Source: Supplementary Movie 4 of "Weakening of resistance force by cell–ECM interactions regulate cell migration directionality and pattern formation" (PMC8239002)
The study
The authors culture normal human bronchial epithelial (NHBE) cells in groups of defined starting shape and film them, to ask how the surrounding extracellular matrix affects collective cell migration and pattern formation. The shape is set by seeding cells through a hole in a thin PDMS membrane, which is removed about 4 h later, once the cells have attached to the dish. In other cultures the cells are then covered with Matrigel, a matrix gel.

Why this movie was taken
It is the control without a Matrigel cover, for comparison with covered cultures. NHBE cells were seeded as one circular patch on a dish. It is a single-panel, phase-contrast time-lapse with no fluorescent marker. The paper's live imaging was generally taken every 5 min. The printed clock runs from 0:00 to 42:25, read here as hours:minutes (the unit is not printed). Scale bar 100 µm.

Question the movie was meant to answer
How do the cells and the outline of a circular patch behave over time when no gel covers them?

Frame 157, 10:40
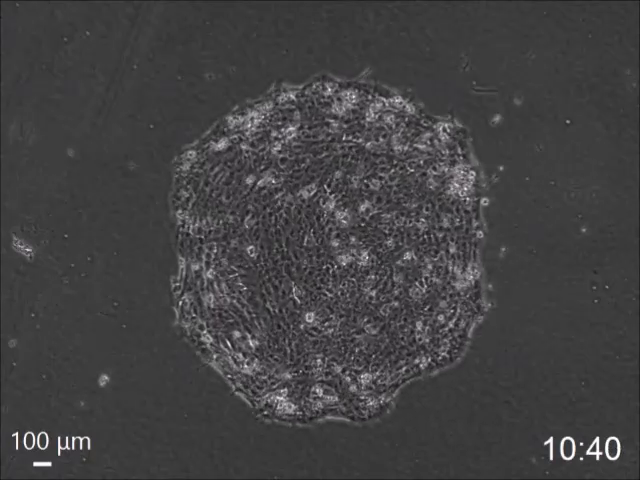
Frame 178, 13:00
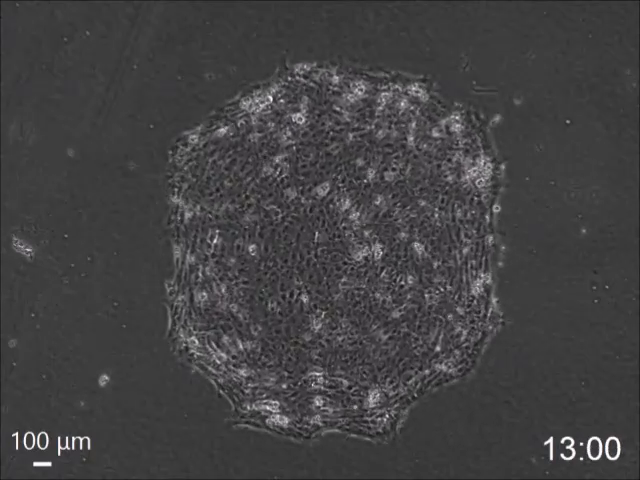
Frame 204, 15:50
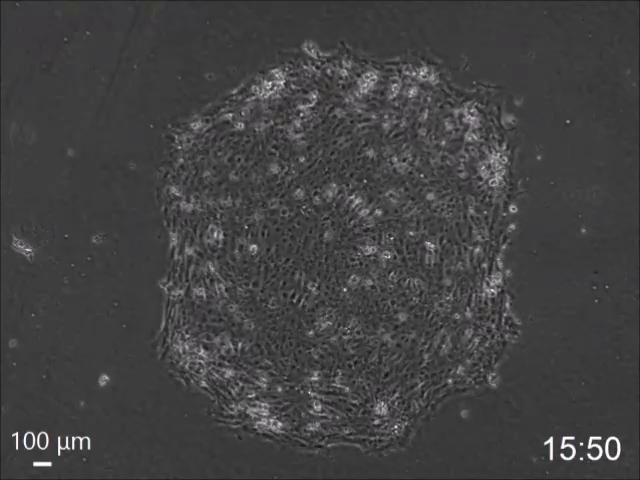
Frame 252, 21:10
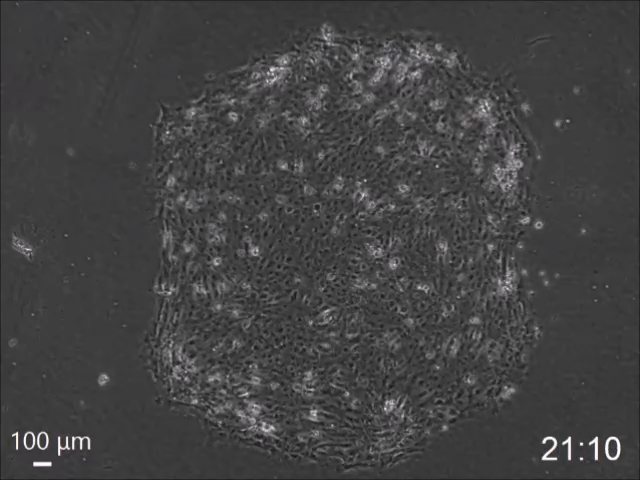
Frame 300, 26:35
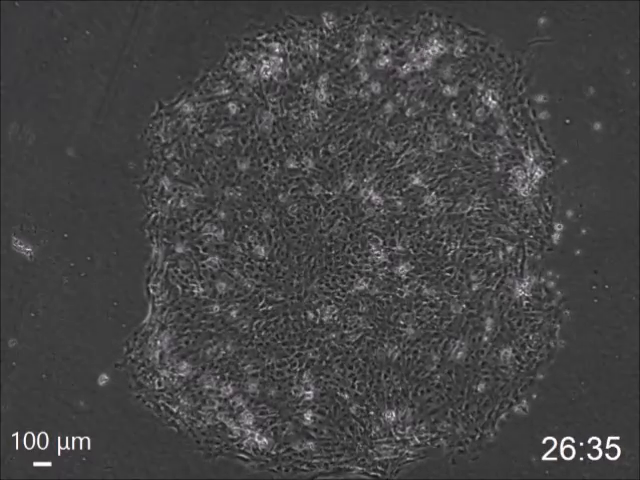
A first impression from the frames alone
Cell orientation behind the rim switches from parallel to the edge to pointing at the edge. Seen: at about 10:40-14:30 cells behind the flanks and bottom lie largely parallel to the rim, whereas by about 28-34 h cells on the right form streams directed toward the margin. The switch follows the slowest expansion (about 16-21 h) and accompanies the partial recovery. Inference: this could be a change in mechanical state, from hoop stretch with edge-parallel tension to outward traction with radial streaming. The notes describe both states but do not treat the switch as a transition.

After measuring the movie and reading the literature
Cells behind the rim turn from edge-parallel to outward
In one uncovered patch of airway cells (1 of 5 movies measured), cells well behind the rim first lie parallel to the edge and by about 25 hours weakly point outward, some hours after the sheet's motion changes from widening like a ring to being stretched outward.

Three tests decide the cause and could not be run: force measurement, cell-shape tracking in moving material, and a second long uncovered colony. The switch is therefore a description of one colony: 1 of 5 movies measured shows it.

Seen: cells in a broad belt behind the rim begin with no preferred direction, lie parallel to the edge by about 11-20 h, and lose that order between 20 and 28 h. At 235-470 um from the edge the sign reverses, from -0.09 to +0.05, near 24-25 h, in 8 of 8 sectors, although the upper right hardly moves. At 120-235 um parallel order only falls to zero on average, with 3 of 8 sectors clearly radial late, and the outermost cells remain mildly parallel. Close views show edge-parallel bands at 13:00-14:20 and streams pointing at both flanks at 33-34 h. It is not a right-hand effect.

The reader's mechanical idea is half supported. Around 7-9 h the outer belt moves out like a rigid ring, so it is stretched round the circumference but not outward, while the interior spreads fastest. After about 13-15 h stretch toward the edge is larger. This comes before the slowest edge advance (16-21 h), and orientation reverses about 10 h later at 235-470 um. Accumulated strain fits that layer (R2 0.86) but not the two neighbours (R2 -0.36, and at most 0.14, where cells lie parallel while strain already points outward). Cell shape may record sheet deformation; cells actively polarising outward could look the same. Tension and traction are untested. Local edge speed does not predict local orientation, so the link with recovery is one of timing only.

Repetition is weak. Movie 3, uncovered, first shrinks and then develops deep radial order (+0.11 by 26 h) without a deep parallel phase. Movie 2, uncovered, grows little and shows weak parallel order with almost no outward flow, which speaks against the deformation account. The uncovered MDCK patch advances edge-first and is weakly radial from about 3 h, as that account predicts, but it is triangular and another cell type. Gel-covered NHBE in Movie 5 shows little deep order.

The paper uses Movie 4 only for rounded expansion and plots area; no orientation measure was found in Figs 2 and 3 or in the supplement passages searched. The nearest opened work reports tangential and radial boundary cells in MDCK colonies; another reports speed overshoot and radial flow. What is left as new is the timing and depth of the change in one colony, after a short search.

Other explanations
1. Active polarisation of follower cells toward the free edge, with deformation as a consequence (about 30%). For: late streams and rising edge speed. Against: strain changes sign before orientation at 40-80 px. Polarity was not measured.
2. Contractile rim cable imposes edge-parallel order early and later breaks (about 15%, may coexist). For: smooth concave arcs remain tangential on the left at 33 h. Against: early order extends to 80-140 px. Actin and myosin are not imaged in this movie.
3. Imaging artefact: density, focus, clumps or compression (under 5%). Against: near-zero S at the start at 20-80 px, small 45-degree component, clump down-weighting. Lead-in frames 1-61 excluded.
4. Coexisting sectors rather than a switch in time (about 5%). Against: 8 of 8 sectors shift at 40-80 px. For: outermost layer stays parallel and upper right hardly changes.

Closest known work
Nearest: PMC7850623 (opened passages): MDCK circular colonies; boundary cells move either tangentially (intact actomyosin cable) or radially (leaders), with a nematic cell-elongation field. Same: both directions near a colony edge, and cell elongation tied to colony deformation. Differs: they coexist among boundary cells in early expansion.
PMC7498264 (opened passages): freely expanding MDCK circles, radial-velocity kymographs, edge speed ramping up over 8 h, overshooting by almost 30% and settling near 30 um/h; trajectories primarily radial in the boundary zone. Differs: passages read give no cell-shape orientation against the edge over time.
PMC4831833 (opened passages): MCF7 circles speed up to 18 h, then slow; no cell-orientation result found.
PMC8478414 (abstract only): confined fibroblasts align radially at a circular boundary; no expansion.
PMC11459176 (abstract only): model of nematic cell-shape order from shear-aligning flow.
Left as new: only the timed parallel-to-radial change at 235-470 um depth in one NHBE colony and its delay after the strain change.

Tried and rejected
First edge-radius script gave only missing values, replaced by rays. Relaxation model gave no usable time constant: tau ran to its bound at 40-80 px, and the model failed at 20-40 and 80-140 px. Vertically flipped texture was meant as a null but is not one for a circular pattern and also shows the switch; the 45-degree component was used instead. Per-sector edge speed does not predict orientation. A first multi-movie script returned nothing, rerun on fewer frames. Movie 2 is of little use: drifting outline, ragged mask, little net growth after 6 h.

